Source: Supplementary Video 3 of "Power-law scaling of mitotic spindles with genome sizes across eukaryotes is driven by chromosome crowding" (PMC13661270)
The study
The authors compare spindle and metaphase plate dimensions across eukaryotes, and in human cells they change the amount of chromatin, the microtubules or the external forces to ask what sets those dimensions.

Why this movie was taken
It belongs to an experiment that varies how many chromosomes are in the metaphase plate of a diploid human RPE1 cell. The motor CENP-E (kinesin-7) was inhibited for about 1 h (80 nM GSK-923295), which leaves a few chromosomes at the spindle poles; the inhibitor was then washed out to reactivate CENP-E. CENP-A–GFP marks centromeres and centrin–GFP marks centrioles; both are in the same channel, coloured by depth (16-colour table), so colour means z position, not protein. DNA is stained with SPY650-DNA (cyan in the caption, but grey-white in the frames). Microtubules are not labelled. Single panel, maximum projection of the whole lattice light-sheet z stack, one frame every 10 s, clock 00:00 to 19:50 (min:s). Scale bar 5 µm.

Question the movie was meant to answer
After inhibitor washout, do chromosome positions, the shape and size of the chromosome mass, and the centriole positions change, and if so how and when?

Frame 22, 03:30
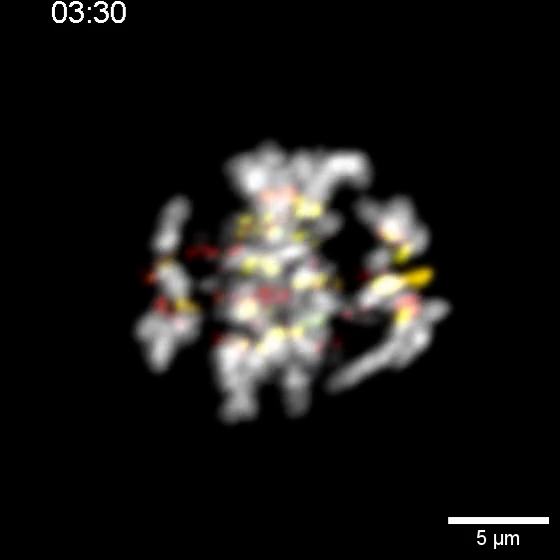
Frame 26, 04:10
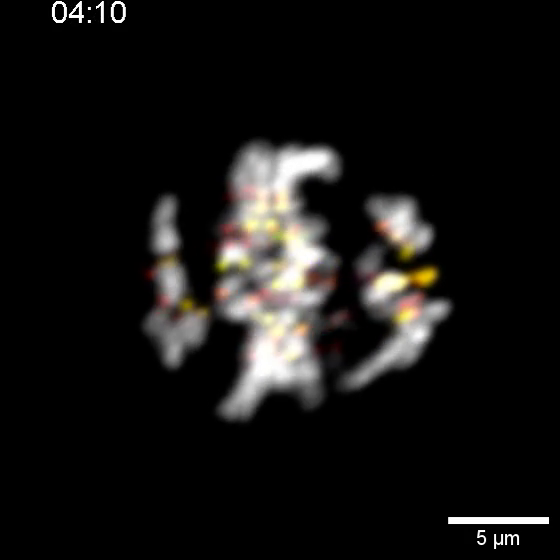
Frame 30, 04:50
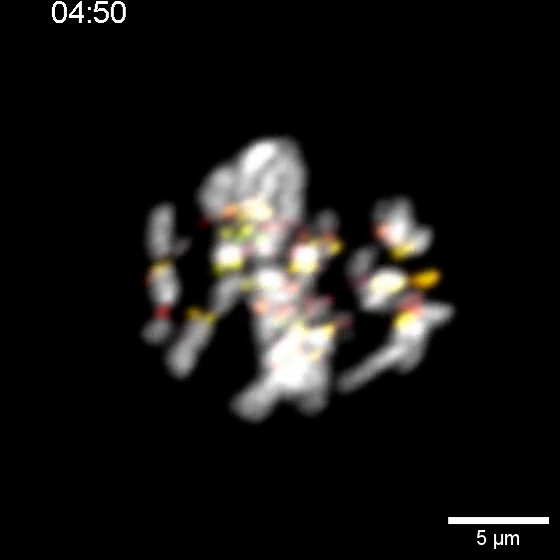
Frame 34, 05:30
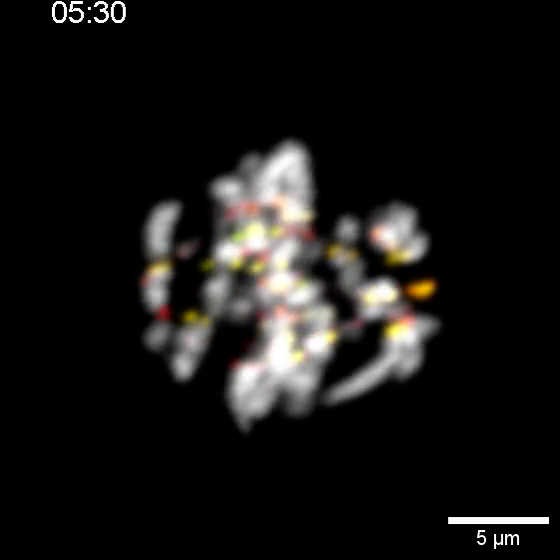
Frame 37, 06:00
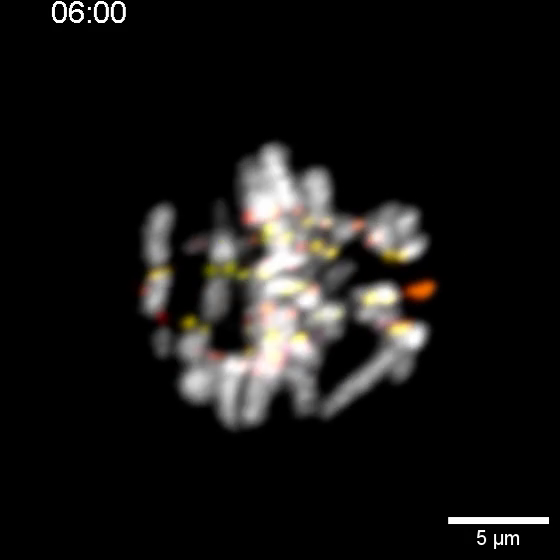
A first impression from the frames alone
Projected spindle growth falls mainly on the smaller polar group's side, and the plate recentres. Seen, by-eye estimates: at about 03:20 the plate middle lies about 6 µm from the smaller group's pole and about 7 µm from the other. By about 10:10 the two distances are nearly equal at about 7 µm, and at the end the plate is slightly nearer the larger group's pole. The added pole distance is thus mostly in one half-spindle. Known: human cells can centre an off-centre plate before anaphase. Inference: uneven polar loads may set unequal half-spindles that even out as chromosomes join. A spindle lengthening in only one half would differ from uniform scaling with chromatin amount.

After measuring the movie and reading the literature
Off-centre chromosome plate recentres as last chromosomes join
In one human cell whose stray chromosomes rejoin the middle, the spindle lengthens by about a micrometre and most of the gain is on one side, because the chromosome plate starts off-centre and ends centred, as human plates are already known to do; whether the stray chromosomes caused the offset cannot be told.

The decisive tests cannot be run: 3D half-spindle lengths and more washout cells are not available. What follows is one cell in projection.

When chromosomes stranded at the poles rejoin the plate after CENP-E is switched back on, does the spindle grow evenly? In this cell (1 of 1) it does not look so. Pole distance rises from about 13.4 to 14.6 µm. From about 03:20 the half on the smaller polar group's side goes from 6.2 to 7.1 µm by 10:00 and about 7.4 at the end, while the other half stays near 7.2. All 18 ways of defining the DNA centre agree: +0.92 to +1.49 against -0.30 to +0.25 µm. A second candidate for the early left pole keeps the asymmetry. Loss of tilt, read from depth colour at an assumed 1.3 µm per colour, accounts for about 0.2-0.3 µm.

How exclusive is it? Less than it looks from 03:20. Starting at frames 11-15 the other half also gains 0.22-0.59 µm, and from frames 6 or 11 the difference between slopes is no longer distinguishable from zero. Still, the left gains more in 26, 22 and 26 of 26 starting windows for core, tips and centromeres. I first thought that the effect vanished with the starting time; that went too far.

The simplest account needs no half that grows by itself: an off-centre plate moves to the middle of a spindle that lengthens as a whole, so the short side gains most. Plates off-centre are ordinary. The one control spindle in Video 4, without polar chromosomes, has a DNA-core half-spindle ratio between 1.31 and 1.06 (centromere offsets smaller), and HeLa plates are published to recentre before anaphase (PMC4536468); a flux mechanism has been proposed (PMC9364240).

Did the uneven polar load cause the offset? Cannot tell. Imbalance near the poles correlates with core offset (rho -0.82; detrended -0.50), and by area it rises just when the core moves off-centre; the plate is also steadier once all have joined. Against this, the link weakens for tips (-0.38) and is absent for centromeres (-0.19), intensity imbalance is flat in frames 6-30, both quantities use the same DNA, and the control is off-centre without load. I give the load idea about 20% and a novel, general version 15%.

The source text reports plate width, thickness, density and spindle width for three cells, not half-spindles; its figures could not be opened. Seen: the asymmetric gain and recentring. Untested: cause, mechanism, repetition.

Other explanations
1. Unequal polar loads set unequal half-spindles (about 20%). For: DNA imbalance near the poles (fixed boundary 4 µm from the midpoint) against core offset, rho -0.82, detrended -0.50 (p 0.012); frames 6-70 detrended -0.60 for core (p 0.029) and tips (p 0.031). Imbalance by area rises from 6.0 to 8.7 µm² just when the core moves off-centre (frames 11-15 to 16-20). Against: detrended over the whole movie tips -0.38 (p 0.07), centromeres -0.19 (p 0.38); intensity imbalance is nearly flat (0.08-0.10) in frames 6-30; offset and imbalance share DNA; 1 cell; control offset without load.
2. Tilt as sole cause (under 5%): explains about 0.2-0.3 µm under the assumed depth scale; would need about 2.7 µm per bin (inference).
3. Wrong left pole as sole cause (under 3%): the alternative spot keeps the asymmetry.
4. Plate middle drawn right by chromosomes merging from the larger right group in frames 45-65 (contributes, share unknown): seen in the kymograph. With all DNA as the middle, the gain falls on the right instead (about 6.2 to 7.2, left stays near 7.1; a check plot).

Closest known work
PMC4536468 (eLife 2015; opened), the nearest: in HeLa cells half-spindle ratios are broad (24.2% outside 0.85-1.15), narrow before anaphase, and recentring was followed for 15 min in cells with uneven centrioles. Same: off-centre plates recentre in human cells. Differs: HeLa, cause is centriole number, not polar chromosomes.
PMC9364240 (opened): flux model and data in which the longer kinetochore fibre fluxes faster and centres kinetochores within minutes. Differs: kinetochore pairs, no washout.
PMC12540835 (opened): RPE1, same inhibitor and washout, lattice light-sheet, polar chromosome congression; no half-spindle asymmetry in the passages found; pole displacement negligible in pseudo-metaphase.
PMC12540731 (opened): CENP-E inhibition and polar chromosomes; no plate position found.
Koprivec et al., cited in PMC12540835: not in the open collection, unread.
Left as new: at most a possible link between unequal polar chromosomes and plate offset, untested beyond this cell.

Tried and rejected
My first reading, that one-sidedness vanishes with another starting time, was overstated: a check went against it (left gains more in 18 of 18 centre variants from frames 11-15 and in 26, 22 and 26 of 26 start windows). The case that suggested it, tips from frames 11-15 (left +0.49, right +0.75), is a minority. Automatic left-pole tracking before frame 46. Polar fraction with boundaries moving with the plate (circular), replaced by fixed ones. All-DNA centroid as plate middle (counts polar DNA). Osmotic-shock panels, length driven by shock. Video 2, no time axis. Video 1 and the nocodazole panel not measured.

